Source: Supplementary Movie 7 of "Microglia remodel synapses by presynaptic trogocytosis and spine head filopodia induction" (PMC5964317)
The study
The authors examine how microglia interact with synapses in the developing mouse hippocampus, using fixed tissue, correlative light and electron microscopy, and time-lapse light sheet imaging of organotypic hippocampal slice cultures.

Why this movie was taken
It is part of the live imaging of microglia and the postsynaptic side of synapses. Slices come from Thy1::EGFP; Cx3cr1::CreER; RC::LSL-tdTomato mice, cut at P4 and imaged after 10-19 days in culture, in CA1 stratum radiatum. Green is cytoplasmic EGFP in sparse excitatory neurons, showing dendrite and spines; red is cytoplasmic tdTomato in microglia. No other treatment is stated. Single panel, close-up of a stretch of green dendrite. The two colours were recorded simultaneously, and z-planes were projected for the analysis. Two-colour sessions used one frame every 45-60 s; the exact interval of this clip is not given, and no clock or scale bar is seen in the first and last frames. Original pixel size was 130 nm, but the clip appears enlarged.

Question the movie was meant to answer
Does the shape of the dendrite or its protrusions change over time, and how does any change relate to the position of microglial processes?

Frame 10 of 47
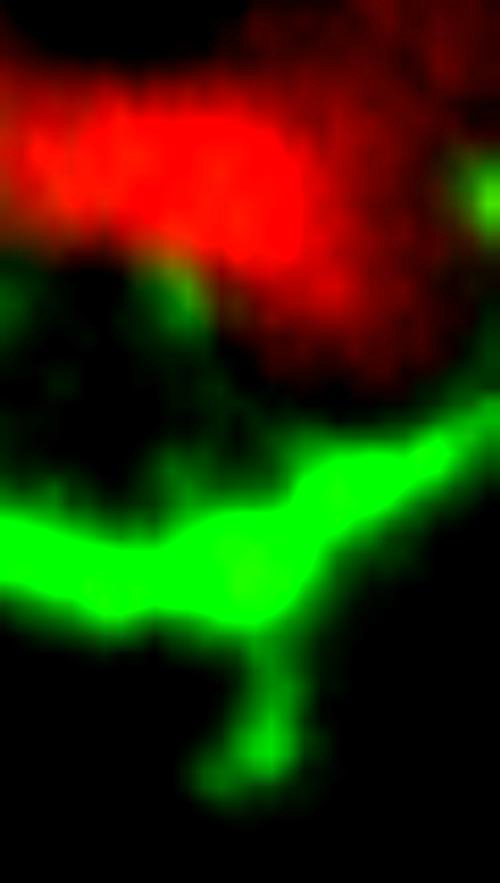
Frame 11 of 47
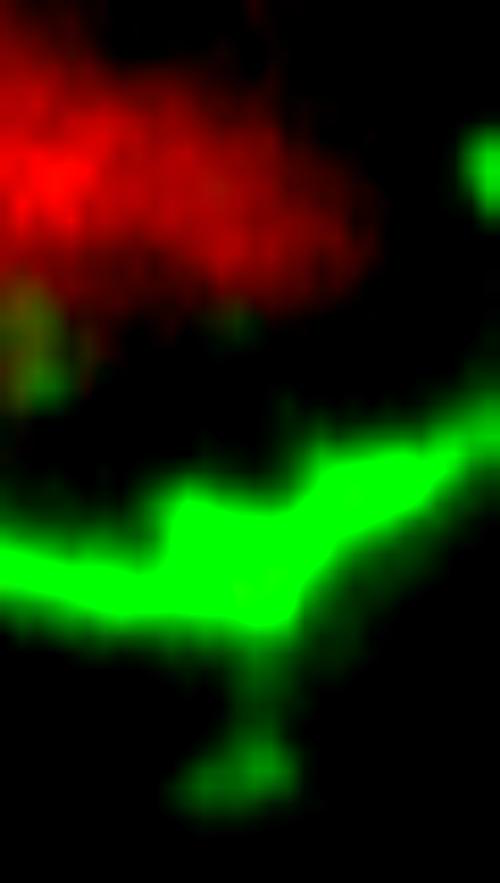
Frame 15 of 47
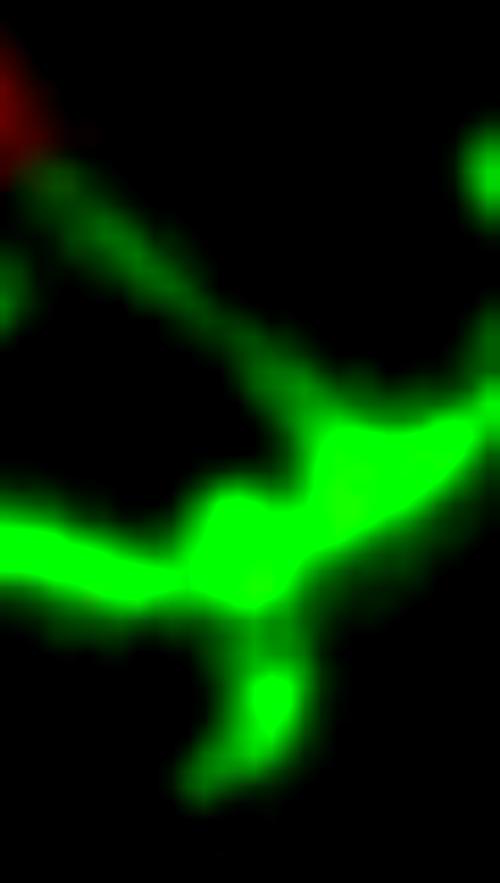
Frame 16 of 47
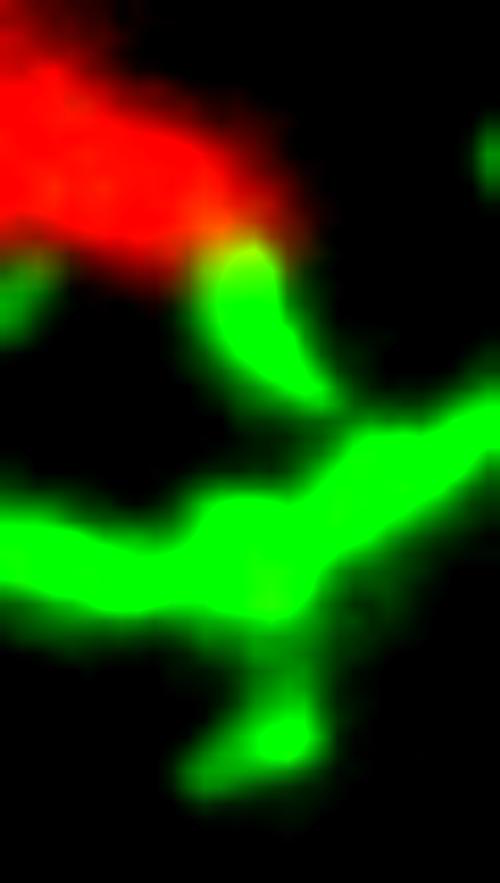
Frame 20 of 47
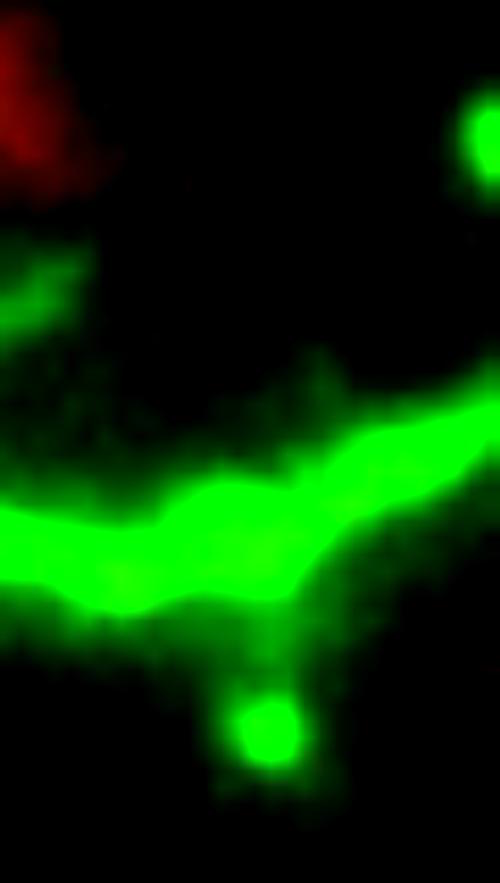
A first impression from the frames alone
A headed protrusion stretches into a long filopodium as the microglia withdraws and returns to a short club as it comes back. Frames: at frame 14 a compact, bright EGFP head abuts the tdTomato edge and has a dim point on its microglial side. At frame 15 the microglia has almost gone, and the protrusion is a long, straight, dim filopodium whose tip reaches the remaining tdTomato. At frame 16 the microglia is back and the protrusion is a short, bright club with its tip still on the edge. A similar filopodium coincides with the retreat at frame 8. Inference: the tip may stay attached and be pulled out, or contact may trigger actin-driven growth from the head. The tip following the microglial edge in both directions favours brief adhesion, but a tilt in depth is not excluded. Established: microglial contact has been linked to filopodium formation in developing cortex. What is unusual here is the reversibility within single frame intervals. The retreats at frames 23 and 30 draw out no filopodium, so retreat alone is not enough.

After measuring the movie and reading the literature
Dendrite protrusion lengthens, then shortens, as microglia move
In one event in a mouse hippocampal slice, a thin protrusion of a nerve-cell branch looked about 1.5 times longer for one frame while a neighbouring immune cell (a microglia) drew back, and became a short, thick club when the cell returned, but the flattened movie cannot show whether it was pulled, grew by itself, or tilted in depth.

Tests that would decide this, unprojected stacks, faster volumes and force or actin perturbation, cannot be run here. The one that could, whether the protrusion tip follows the microglial edge better than time-shuffled microglia, did not reach significance (p=0.09). So the shape change in the picture is confirmed for one event, and its cause is not known.

The sequence itself is clear. At frame 14 a bright head abuts red. At frame 15 red has almost gone and a thin filopodium reaches its remnant. At frame 16 a thick club overlaps the returned red. Projected length goes from about 1.8 to 2.7 to 1.6 µm (scale inferred from Fig. 6d, approximate). Dendrite and spine do not jump, so a focus shift of the neuron or a splice is unlikely.

Several measurements speak against microglial pulling as the rule. At frame 8 the filopodium tip is 0.8 µm from red and no protrusion was visible one frame earlier. At frame 19 the tip is about 0.1 µm from red, yet the next retreat leaves a stub. Of eight retreats, two show a long filopodium, one a short one and five a stub or nothing, and only one has a long filopodium with its tip on red. Over the whole clip distal green and red do not correlate. In Movie 8, the one other movie opened, a spine-head filopodium lengthens a frame after red has gone. The neuron's own quick growth and retraction, perhaps after contact, fits these events better.

Tilt in depth also remains. The club holds at least 2.7 times the summed green of the filopodium, which a tilting rod would not show in a sum projection; but the projection type is not stated and only selected planes were used.

The source paper covers most of the finding. It uses Movie 7 for filopodium induction, and Fig. 6d shows the frame 8-like filopodium after red has gone. It reports spine stretching and lists tension among possible mechanisms. A referee asked about stretching versus outgrowth and the authors agreed they could not tell. Work in cortex reports contact followed by filopodia, with a local actin rise. What is left is one reversible event, not described in what I read: a new instance of known behaviour. Pulling is allowed for it, but not shown.

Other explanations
1. Brief adhesion and pulling (about 15%). For: overlap at f14, f15, f16. Against: 1 of 8 retreats fits; f8, f19-20 and Movie 8 do not; shuffle p=0.09.
2. Tilt in depth, or different parts captured in the projected planes (about 30%). For: only planes containing the spine were projected, projection type for this movie is unknown, and the microglia can leave the slab in z. Against: summed green rises at least 2.7-fold as length falls from 2.7 to 1.6 µm, which a fixed-volume rod in a sum projection would not do; in a maximum projection, overlap along the axis could brighten it, so tilt stays open. Neuron landmarks do not jump.
3. Chance coincidence of motile filopodium and motile microglia (included in the 50% for the neuron's own growth). For: shuffle p=0.09, no whole-clip correlation, 2 of 8 retreats. Against: both long frames in the lowest-red set, p about 0.02, post hoc.
4. Neuron drift, focus jump or splice (<5%): no outlier at f8 or f15.
5. Colour bleed making the filopodium (<3%): it is clearest when red is nearly absent. Residual microglial YFP could add a little green where it overlaps red at f14 and f16.

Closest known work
PMC5964317 (source, opened): nearest. Same movie, microglia-associated filopodia, spine stretching, and pulling offered as one mechanism. Left as new: only the one f14-16 event, length up and then down within two frames as red leaves and returns.
PMC5007295 (opened, passages): contact followed by dendritic filopodia in P8-10 cortex, with local Ca2+ and actin rise, median latency 3 min. Differs: no shortening on microglial return in the passages seen.
PMC7470825 (opened, passages): new spine-head and bouton filopodia after synaptic photodamage in adult cortex, with microglial contact; depletion showed the presynaptic filopodia depend on microglia. Differs: sampled every 10 min.
PMC6689027 (abstract only): pulling filopodium tips by beads gives sustained growth in other cells, so pulling and growth need not be alternatives.

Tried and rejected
Tip follows the red edge better than chance: not supported (4 of 37 shifts as good; p=0.09; p=0.43 with f8 and f19).
Retreat predicts a long filopodium: not supported (2 of 8; whole-clip rho -0.03).
Neuron focus jump at f8 or f15: not found.
First length measure discarded because the mask caught dendrite and left neurite; second still caught the left neurite in several frames and its f16 sum; replaced by a cleaner mask. Movie 8 leftmost-green values are contaminated early on; only f20-25 used, with a check.
Absolute scale: the movie looks stretched vertically relative to Fig. 6d, but noise texture did not support that and the pixel test found only 8 px codec blocks, so µm are approximate.
Two searches for microglial pulling of dendritic filopodia returned no direct report; open-access abstracts only.

